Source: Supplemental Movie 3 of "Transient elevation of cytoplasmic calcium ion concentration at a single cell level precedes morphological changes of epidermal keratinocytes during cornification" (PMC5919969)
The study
The authors use two-photon microscopy on the skin of living, isoflurane-anaesthetised mice to follow cytoplasmic calcium in epidermal keratinocytes, from the basal layer to the granular layer, and ask how it relates to their differentiation and cornification.

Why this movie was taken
It is part of the basic description of calcium in the basal layer, the lowest layer of the epidermis, in unstimulated skin. The mice express the calcium sensor GCaMP3 throughout the body (green, brighter when cytoplasmic calcium rises). In the matching figure, red is autofluorescence and blue is second-harmonic signal from dermal collagen; the same colours are assumed here. The skin site is not stated for this movie; the matching figure shows ear skin. Single panel, horizontal view. The printed clock (h:m:s) runs from 00:00:00 to 02:13:59; the frame interval is not stated, but the clock and the number of distinct frames suggest roughly 20 s. Scale bar 20 µm.

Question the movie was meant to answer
Does calcium change in cells of the basal layer over time, and if so, where, for how long, and in what spatial arrangement?

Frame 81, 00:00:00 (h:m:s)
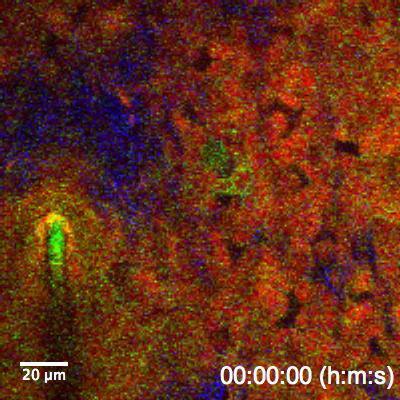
Basal keratinocytes form the proliferative floor of the epidermis: anchored to the basement membrane above dermal collagen, they divide and supply the cells that move up, differentiate and finally cornify. Like other cells, they are expected to keep cytoplasmic calcium low by pumping it out and into the endoplasmic reticulum, so a brief release from stores or entry through membrane channels can act as a signal. In other epithelia such signals may stay in one cell or spread to neighbours through gap junctions or released ATP. GCaMP3 reports these rises, and the recording asks whether they occur in unprovoked skin, for how long, and in one cell or in groups.

At the start most of the sheet is quiet: autofluorescence outweighs GCaMP3 across the keratinocytes. The exception is a small patch near the centre, about one or two cells across, where GCaMP3 is modestly raised, suggesting higher calcium there; a single frame cannot separate a transient from stronger sensor expression or another cell type. Collagen second-harmonic signal shows that the undulating dermis enters this optical plane beside the epidermal cells. The bright rod with a surrounding sheath is probably a hair in its follicle, and its steady keratin autofluorescence should not be read as calcium.

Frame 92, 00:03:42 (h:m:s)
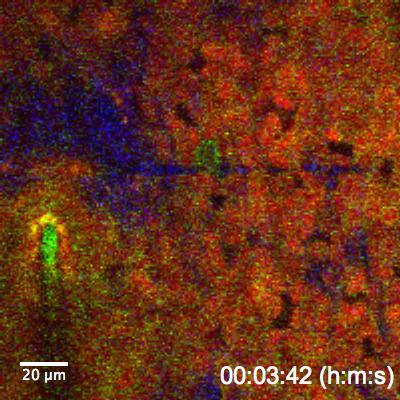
The central patch resolves into two or three neighbouring cells that briefly raise calcium together. The rise was already under way just below the persistently bright cell when recording began. By 20 s it covers an area about 20-25 µm across, and the bright cell itself reaches about 1.6 times its usual GCaMP3 signal with unchanged autofluorescence. Most of the group is down by 40 s and all of it by 1 min, probably because pumps returned calcium to stores and out of the cells. Activity therefore passed from one cell to its neighbour within 20 s, as gap junctions or released ATP would allow, though a shared trigger is also possible.

The bright cell, roughly 11 by 14 µm, then holds its modest signal through 3 min 42 s. Its extra rise suggests that its sensor was not saturated. Sustained calcium, stronger sensor expression or, given its weak autofluorescence, a non-keratinocyte all remain possible.

Elsewhere the sheet is nearly quiet: one spot cut off by the field edge, about 75 µm away, is raised only at 2 min 41 s. The transient collagen-rich stripes are probably breathing movements dipping the scan toward the dermis.

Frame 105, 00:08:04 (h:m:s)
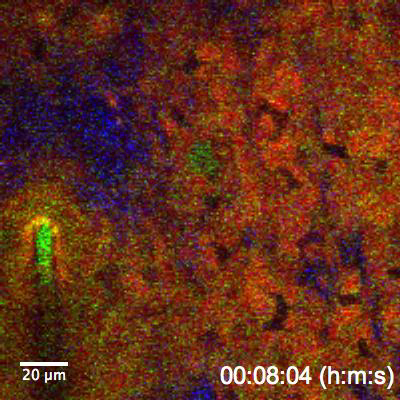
The keratinocytes just below the persistently bright cell fire a second short calcium rise. GCaMP3 there is at background at 4 min 22 s, raised 2.6-fold at 4 min 42 s, still raised at 5 min 03 s, fading at 5 min 23 s and back at the level of the sheet by 5 min 43 s, so the event lasted roughly 40-80 s. It covers about 200 µm², probably about two cells, at the same place as the rise at the start: this small neighbourhood signals repeatedly, minutes apart. Repeated firing of the same basal cells has been recorded in mouse epidermis before (PMC10140546). Store release followed by pump-driven clearance would fit the time course, but the movie cannot identify the calcium source.

This time the bright cell does not clearly join: it keeps its modest signal through 8 min 04 s, with autofluorescence still weak. Contact with active neighbours is therefore not enough on its own to raise it. Its steadiness makes a single short transient unlikely as its explanation, but sustained calcium, stronger sensor expression or a different cell type all remain possible. No cell farther away joins in.

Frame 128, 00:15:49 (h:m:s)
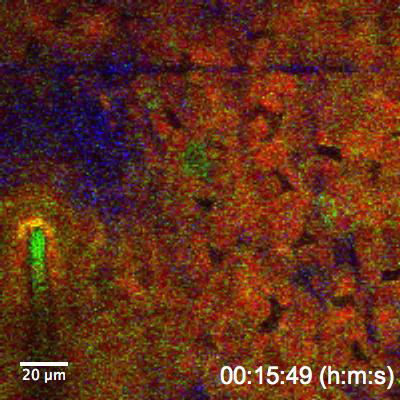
A second part of the basal sheet now becomes active: a keratinocyte almost 60 µm from the persistently bright cell raises its calcium. GCaMP3 there is at background at 14 min 28 s and patchily raised over roughly one cell's area at 15 min 49 s, so the rise began within about 80 s. A smaller, fainter spot nearer the dermal collagen may be another cell starting to respond, but it is close to the noise.

The cells between these sites stay quiet, which argues against a broad wave travelling out from the bright cell. Independent, cell-by-cell store release or channel opening is the simpler reading, though the movie cannot show which.

The upper cell has now kept a similar GCaMP3 signal for nearly 16 min, making a prolonged state or a distinct cell type more likely than one ordinary transient. Its lower neighbour shows no clear further rise, although a very brief one could have been missed.

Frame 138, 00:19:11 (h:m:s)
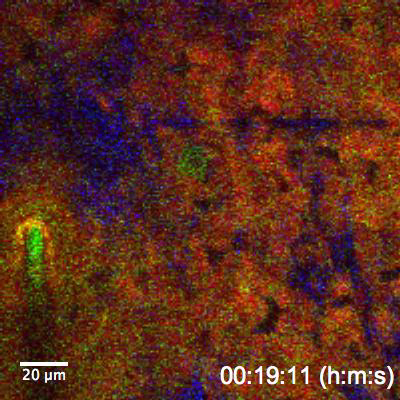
Separate keratinocytes across the basal sheet fire short calcium rises one after another, without recruiting their neighbours. The distant cell active at 15 min 49 s is already at background by 16 min 09 s. At 16 min 29 s a cell about 20 µm from the persistently bright cell is faintly raised, close to the noise; a clearer patch appears near the hair follicle at 16 min 50 s, and a cell beside the collagen-rich area is raised at 17 min 30 s and still faintly so at 17 min 50 s. All but the last are seen in a single image, so each lasted under about 40 s; the last lasted 20-60 s. The sites lie tens of micrometres apart in no spatial order, which supports local triggering over a travelling wave; rapid clearance by pumps probably ends each rise. In other recordings of mouse basal epidermis, about two thirds of events are likewise isolated single cells (PMC10140546).

The cell at 17 min 30 s shows GCaMP3 as a ring about 10 µm across, as expected for a cytoplasmic sensor around a nucleus. The persistently bright cell keeps its signal past 19 min, so its steady state still differs from these transients. No clear transient remains at 19 min 11 s.

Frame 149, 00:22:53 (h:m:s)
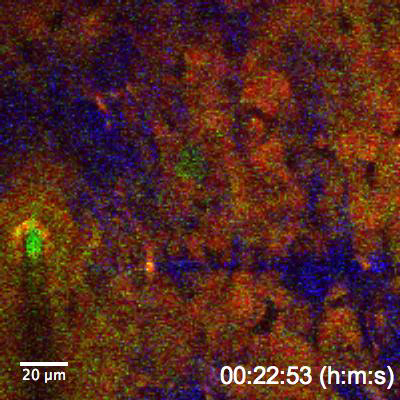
The basal sheet falls quiet again: after the run of single-cell rises between about 15 min 49 s and 17 min 50 s, no keratinocyte shows a clear new GCaMP3 rise through 22 min 53 s. Rises as short as the earlier ones, many of them under 40 s, can fall between images taken 20 s apart, so the silence is not complete proof of inactivity. Signalling in this unprovoked skin is nevertheless uneven in time. The earlier run may be chance coincidence of independent cells or a shared, passing change in excitability; the movie cannot yet separate these.

The persistently bright cell keeps its signal and its position, now for almost 23 min. Its central dark area is less distinct at the end, probably because the scan cuts it at a slightly different depth. Staying put makes a crawling immune cell less likely, but a sessile one remains possible.

More dermal collagen enters the plane by the end, so the tissue has probably shifted slightly. A small bright spot appearing with it is autofluorescent, not a calcium event.

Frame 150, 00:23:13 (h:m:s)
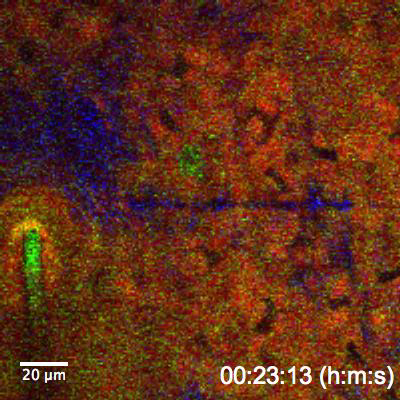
The basal keratinocytes stay quiet over these 20 s: no cell shows a clear new GCaMP3 rise, so the lull since about 17 min 30 s continues. The tissue itself has moved. The collagen that filled the gaps between epidermal cells at 22 min 53 s has largely dropped out, more keratinocyte autofluorescence has returned, and a longer stretch of hair shaft is in view. The plane is probably back within the basal layer, so the earlier shift was at least partly a brief displacement, most likely breathing, rather than a lasting drift. The small autofluorescent spot has vanished with the collagen, as expected of a structure lying slightly deeper.

The persistently bright cell again shows GCaMP3 around a darker centre, probably its nucleus. Its ring returning as the depth changes supports the earlier view that the blurring came from where the cell was cut, not from a change in its calcium.

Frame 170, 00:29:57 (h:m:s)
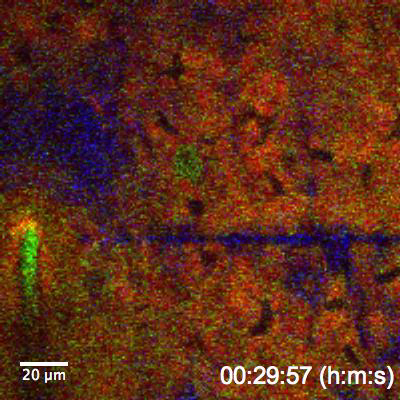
One basal keratinocyte breaks the quiet: at 25 min 55 s a patch about one cell wide, some 30 µm from the persistently bright cell and away from the follicle, shows GCaMP3 at nearly twice its resting level. It is at rest 20 s earlier and again 20 s later, so the rise lasted under 40 s. It ends a lull of about 8 min since the last rise at 17 min 50 s. Its immediate neighbours stay low, as expected of store release or channel opening in a single cell, and no wave or group response is seen through 29 min 57 s. Still shorter rises could fall between images 20 s apart, so the true rate of firing may be higher.

The persistently bright cell keeps its place among its neighbours, its GCaMP3 around a darker, probably nuclear, centre and its autofluorescence low. Nearly 30 min of continuous signal is hard to reconcile with repeated brief transients alone. Sustained calcium, higher sensor expression or a sessile non-keratinocyte all remain possible.

The collagen bands at 28 min 57 s and 29 min 57 s fit momentary breathing displacements, since the cells around them keep their arrangement.

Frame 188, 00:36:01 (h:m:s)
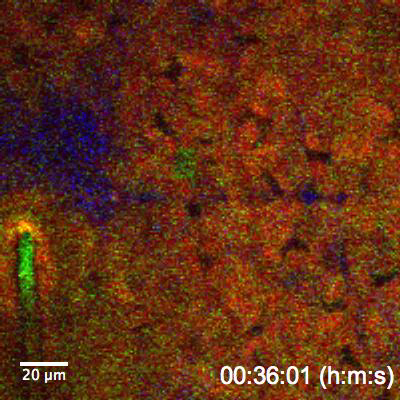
Single keratinocytes fire again, this time on the side of the sheet far from the follicle. At 31 min 38 s a cell almost 80 µm from the persistently bright cell more than doubles its GCaMP3 signal, and at 32 min 39 s another, about 30 µm from the first, rises more weakly. A fainter patch elsewhere at 32 min 19 s is a possible third. Each is seen in one image only, so each lasted under about 40 s, and cells between them stay low. Three rises within a minute or so hint at shared excitability, but chance timing of independent cells would look the same. The sheet then stays largely quiet through 36 min 01 s.

The persistently bright cell keeps its place, and its signal remains about 1.6 times that of the cells around it. A less distinct ring at the end probably means that the plane cuts it a little differently.

The dark bodies among the keratinocytes, with little autofluorescence or GCaMP3, also hold their positions. One shortens, lengthens again at 35 min and shortens once more, longest when more collagen is in view, suggesting changing depth rather than shape. They could be resident dendritic cells, but no marker identifies them.

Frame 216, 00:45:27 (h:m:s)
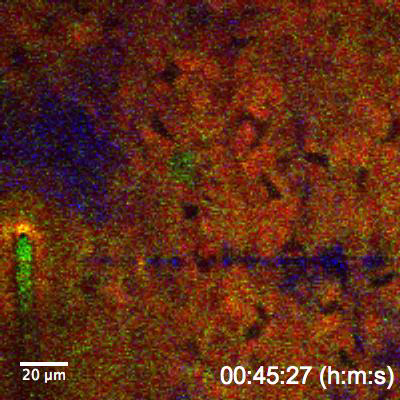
Two more single-cell calcium rises occur in quick succession. At 43 min 46 s a keratinocyte about 80 µm from the persistently bright cell raises GCaMP3 to about 1.7 times rest, at or within a cell width of the one that fired at 31 min 38 s, so the same cell or a close neighbour is probably signalling repeatedly. At 44 min 06 s another rises to 1.6 times rest, in the region beside the dermal collagen where a cell fired at 17 min 30 s. Each is gone in the next image, 20 s later, and no cell between them is raised. Before this, about 11 min passed since the last clear rise, so activity is sparse but returns to some of the same neighbourhoods, perhaps because cells there share a cell-cycle stage or a more excitable state.

The persistently bright cell again shows GCaMP3 around a dark, probably nuclear, centre. That argues against a progressive calcium fall and favours changes in where the cell was cut.

The dark bodies keep their places. The one that shortens and lengthens does so again, reversibly, and is long when more collagen is in view, which still fits changing depth better than active reshaping.

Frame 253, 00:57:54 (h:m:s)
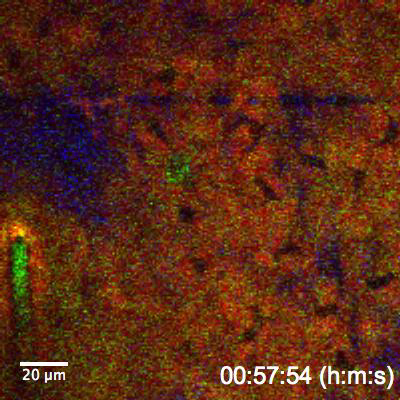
Single keratinocytes keep firing at long intervals, with no sustained or spreading response through 57 min 54 s. At 47 min 28 s a small GCaMP3 patch beside collagen, about 90 µm from the persistently bright cell, reaches 1.75 times rest. At 50 min 50 s a cell about 80 µm from the bright cell rises to 1.6 times rest, at or within a cell width of the place that fired at 31 min 38 s and 43 min 46 s. That makes three rises there, 7-12 min apart, which points to one cell or a small neighbourhood that is more excitable than the rest. Each of these two rises appears in one image and is absent 20 s before and after, so neither lasted as long as 40 s, and neighbours do not join in. Brief rises between images could have been missed.

The persistently bright cell keeps its GCaMP3 signal for almost 58 min. It, the dark bodies and the hair have shifted together by a few micrometres, so the tissue moved while these cells kept their places. That stability favours a lasting property of the cell, such as sustained calcium, higher sensor expression or a distinct sessile cell type.

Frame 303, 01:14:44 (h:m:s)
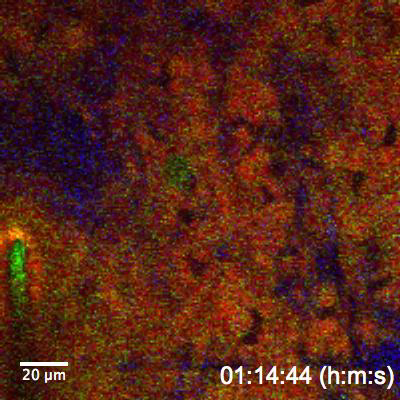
A burst of calcium activity ends in a multicellular response around the persistently bright cell. A faint rise beside collagen at 01:04:58 comes first. At 01:05:59 two keratinocytes about 55 µm apart double their GCaMP3 signal at once, one 24 µm from the bright cell and one at the site almost 80 µm away that fired earlier. A cell cut off by the field edge is raised at 01:06:19. At 01:06:59 the lower part of the bright cell and the cells touching it reach nearly three times rest over about 260 µm². At 01:07:20 these have fallen almost to rest, while a group about 30 µm across, beside them on the side of the follicle and large collagen area, is raised; by 01:07:40 nearly all are quiet. The centre of activity moved about 17 µm in 20 s, which suggests cell-to-cell spread through gap junctions or released ATP, though separate triggers in turn would look similar. Mouse basal cells elsewhere also signal in neighbourhoods, mostly of up to ten cells (PMC10140546).

The bright cell returns to its steady level. It looks dimmer at 01:14:44 as more collagen enters the plane, and several dark bodies fade while one near the lower collagen lengthens, which fits different depths.

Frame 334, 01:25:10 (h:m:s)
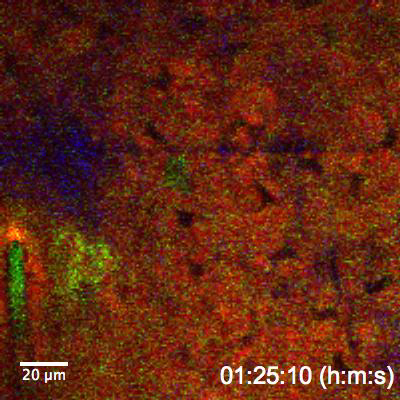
A group of neighbouring basal keratinocytes beside the hair follicle raises calcium together, twice within a minute or so. GCaMP3 is at rest at 01:23:29, more than doubled at 01:23:49 over an area about 30 µm across, back at rest at 01:24:10 and 01:24:30, and raised again over the same area, slightly larger, at 01:24:50 and 01:25:10. The patch lies some 25 µm from the hair shaft, and its bright rims around darker, probably nuclear, centres show that it spans several cells. Firing in the same territory twice suggests that a fixed set of coupled cells, or a repeating local trigger, defines the group. Gap junctions or released ATP could link them; both rises were already wide when first seen, so the order of recruitment is unknown. This second multicellular site, after the one around the persistently bright cell, shows that group signalling is not confined to that cell's surroundings.

The persistently bright cell, about 50 µm away, shows no matching increase, so the response is local. As collagen recedes, several dark bodies sharpen while the one that had lengthened near the lower collagen disappears, again favouring different depths over reshaping.

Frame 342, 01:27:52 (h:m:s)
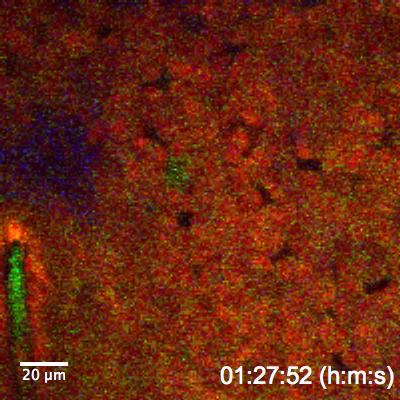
The keratinocyte cluster beside the hair follicle ends its second shared calcium rise abruptly. GCaMP3 was strong across the group at 01:25:10, is at the level of the surrounding sheet by 01:25:30, and stays there through 01:27:52. This second rise therefore lasted between 20 s and about 1 min. The hair and nearby collagen look much the same across the loss, so calcium was probably cleared rather than the cells leaving the plane. Several cells recovering within the same 20 s suggests coupling or a shared trigger, with pumps then restoring resting calcium.

At 01:25:51 a single cell touching the lower side of the persistently bright cell, more than 40 µm from the cluster, raises GCaMP3 to about twice rest, and it is back at rest 20 s later. Nothing between the two sites is raised, so it is probably an independent rise, in a neighbourhood that has fired several times before, rather than the front of a wave; a fast wave could still pass between images.

The persistently bright cell keeps its signal throughout, unlike the cluster. As collagen recedes by the end, a few dark bodies fade while others persist, again fitting different depths.

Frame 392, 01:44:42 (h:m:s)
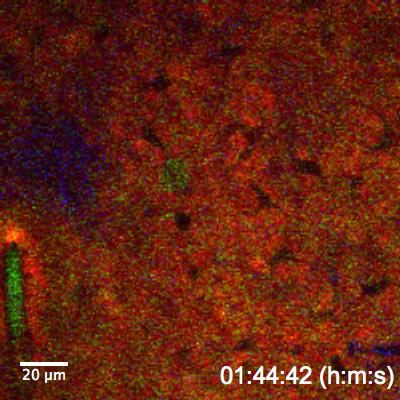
The basal sheet returns to sparse, weak single-cell rises after the cluster beside the follicle. At 01:30:33 a keratinocyte about 18 µm from the persistently bright cell reaches 1.8 times its resting GCaMP3 signal. At 01:34:16 one or two cells within the area of the earlier follicle-side cluster rise to about 1.9 times rest, while the remainder of that group stays low, so members of the group can also fire without recruiting it. Fainter patches at 01:36:17, about 20 µm from the hair tip, and at 01:41:20, about 25 µm from the bright cell, are close to the noise. The two clear rises appear in one image and are gone 20 s before and after, as expected of store release or channel opening in single cells. No multicellular rise is seen through 01:44:42, though one shorter than 20 s could fall between images.

The persistently bright cell keeps its GCaMP3 signal and position for nearly 105 min, unchanged beside the first of these rises, again favouring a lasting property of that cell. The dark bodies also stay put. Collagen appears as thin stripes at a different place each time, fitting momentary breathing dips rather than tissue remodelling.

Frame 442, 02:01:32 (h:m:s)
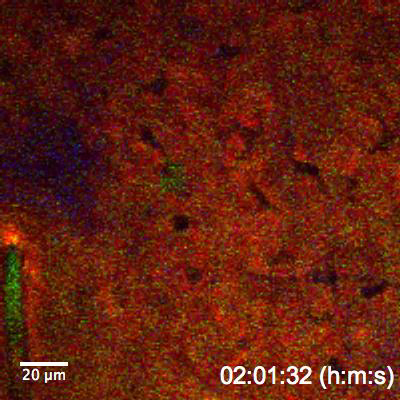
The largest calcium response of the movie sweeps up a patch of keratinocytes beside the persistently bright cell. One cell about 20 µm away, on its follicle side, is raised from 01:46:43 to 01:47:23 and quiet at 01:47:44. At 01:48:04 GCaMP3 is raised more than threefold across an area 40-50 µm wide, about 1500 µm² and perhaps fifteen cells, with bright rims around dark nuclei. It includes the cell that fired first, and the bright cell sits at its border with about twice its usual signal. Smaller parts stay or become raised at 01:48:24 and 01:49:04, and all are quiet by 01:49:25. The early cell may have seeded the group through gap junctions or released ATP, but the spread was too fast to see. The sharp border against quiet cells suggests limited coupling.

Single-cell rises follow at 01:54:48 and 01:56:49, and cells cut by the field edge are raised at 01:49:04 and 01:51:06. At 01:59:10 a fainter arc around the follicle brightens without a change in autofluorescence, perhaps follicle epithelium responding together. The bright cell keeps its signal past two hours; its doubling with the group shows that it still responds to calcium.

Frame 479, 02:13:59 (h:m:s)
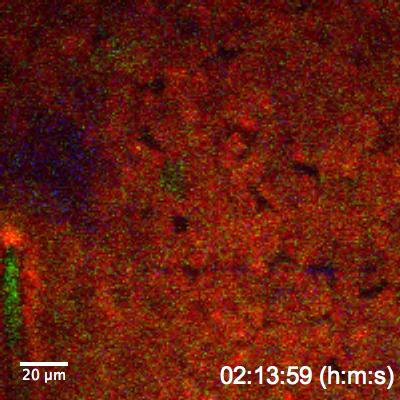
Single keratinocytes go on firing to the end. At 02:01:52 a cell beside the lower collagen, about 70 µm from the persistently bright cell, doubles its GCaMP3 signal; a second, about 57 µm away, does so at 02:04:54, and one at or next to the first site rises at 02:12:59 and is still raised 20 s later. At 02:13:59 an area about 15-20 µm across, beyond the large collagen-rich area and some 57 µm from the bright cell, is raised. It was at rest 20 s before. Its width suggests one or two cells, and its decay is not recorded.

The persistently bright cell keeps its signal for the full 134 min. It is dimmer at the end, but so is the whole sheet: its signal stays about 1.6-1.7 times that of its surroundings, so no calcium fall in this cell is needed. Its identity remains open. The dark bodies hold their places.

Overall, this unprovoked basal layer shows low calcium interrupted by some two dozen single-cell rises, mostly under 40 s, and a few shared by groups of neighbours, near the bright cell and beside the follicle. Several neighbourhoods fire more than once.

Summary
Basal keratinocytes renew the epidermis from the basement membrane, and in this unprovoked sheet they mostly keep cytoplasmic calcium low, interrupted by brief local rises throughout the 134 min. About two dozen are one cell wide, scattered over the sheet and usually visible in a single image, so under about 40 s. Others are shared. A rise beside a persistently bright cell spread into that cell at 20 s, and the cells below it fired again at 4 min 42 s. At 01:06:59 the bright cell and its contacts were raised, followed 20 s later by a neighbouring group about 30 µm across. Beside the hair follicle a group of similar size fired at 01:23:49 and again at 01:24:50. The largest response, 40-50 µm wide and perhaps fifteen cells, came beside the bright cell at 01:48:04. Store release or channel entry followed by pump clearance would fit these short events, but the movie does not show the mechanism. The tissue drifted almost 20 µm while its cells largely kept their arrangement.

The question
The movie answers much of it. Calcium does change in basal cells over time, in single cells and in groups of neighbours. Most rises last less than 40 s; the longest clear ones last about a minute. Sites are scattered but not all used equally: the surroundings of the bright cell, the follicle-side group and a site about 80 µm from the bright cell all fire more than once. Groups arise and fall within 20-60 s and have clear borders. One shifted by about 17 µm between images, which suggests spread, but the order of recruitment is otherwise unseen. Images 20 s apart must miss many events: in the same study's recordings with 2 s images, single-cell rises typically last about 10 s or less. Whether the persistently bright cell represents sustained calcium is unresolved.

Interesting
First, the persistently bright cell shows GCaMP3 for 134 min at about 1.6-1.7 times its surroundings, with little autofluorescence, yet rises further with its neighbours at 20 s, 01:06:59 and 01:48:04. I am confident of its persistence and fairly confident that it joins in, although overlap with neighbours could contribute. It could be a sessile non-keratinocyte, such as a Langerhans cell, T cell or melanocyte, or a keratinocyte with more sensor or sustained calcium. Whether it triggers the groups around it is a guess. Lineage reporters, a calcium-insensitive reference protein and ablation of this cell would test these ideas.

Second, groups fire repeatedly in the same territory, and the largest followed a rise in one of its members by less than a minute. Gap junctions, released ATP or a shared trigger such as a nerve could link the cells. In mouse basal epidermis, loss of connexin 43 left the distribution of signalling-neighbourhood sizes unchanged but made the neighbourhoods more spatially confined and more repetitive (PMC10140546), so other connexins or ATP deserve testing. I am confident of the groups, not of the link. Sub-second imaging with gap-junction blockers or apyrase would help.

Third, dark, often elongated bodies lie among the keratinocytes, and several keep their places for over two hours. The apparent length of one follows the amount of collagen in view, so depth explains its changes better than reshaping. They could be resident dendritic cells with low calcium, whose T-cell members are known to keep cell bodies in the basal layer (PMC6023976), or gaps or folds. My confidence is low. Z-stacks with Langerhans-cell, T-cell and membrane markers would tell.

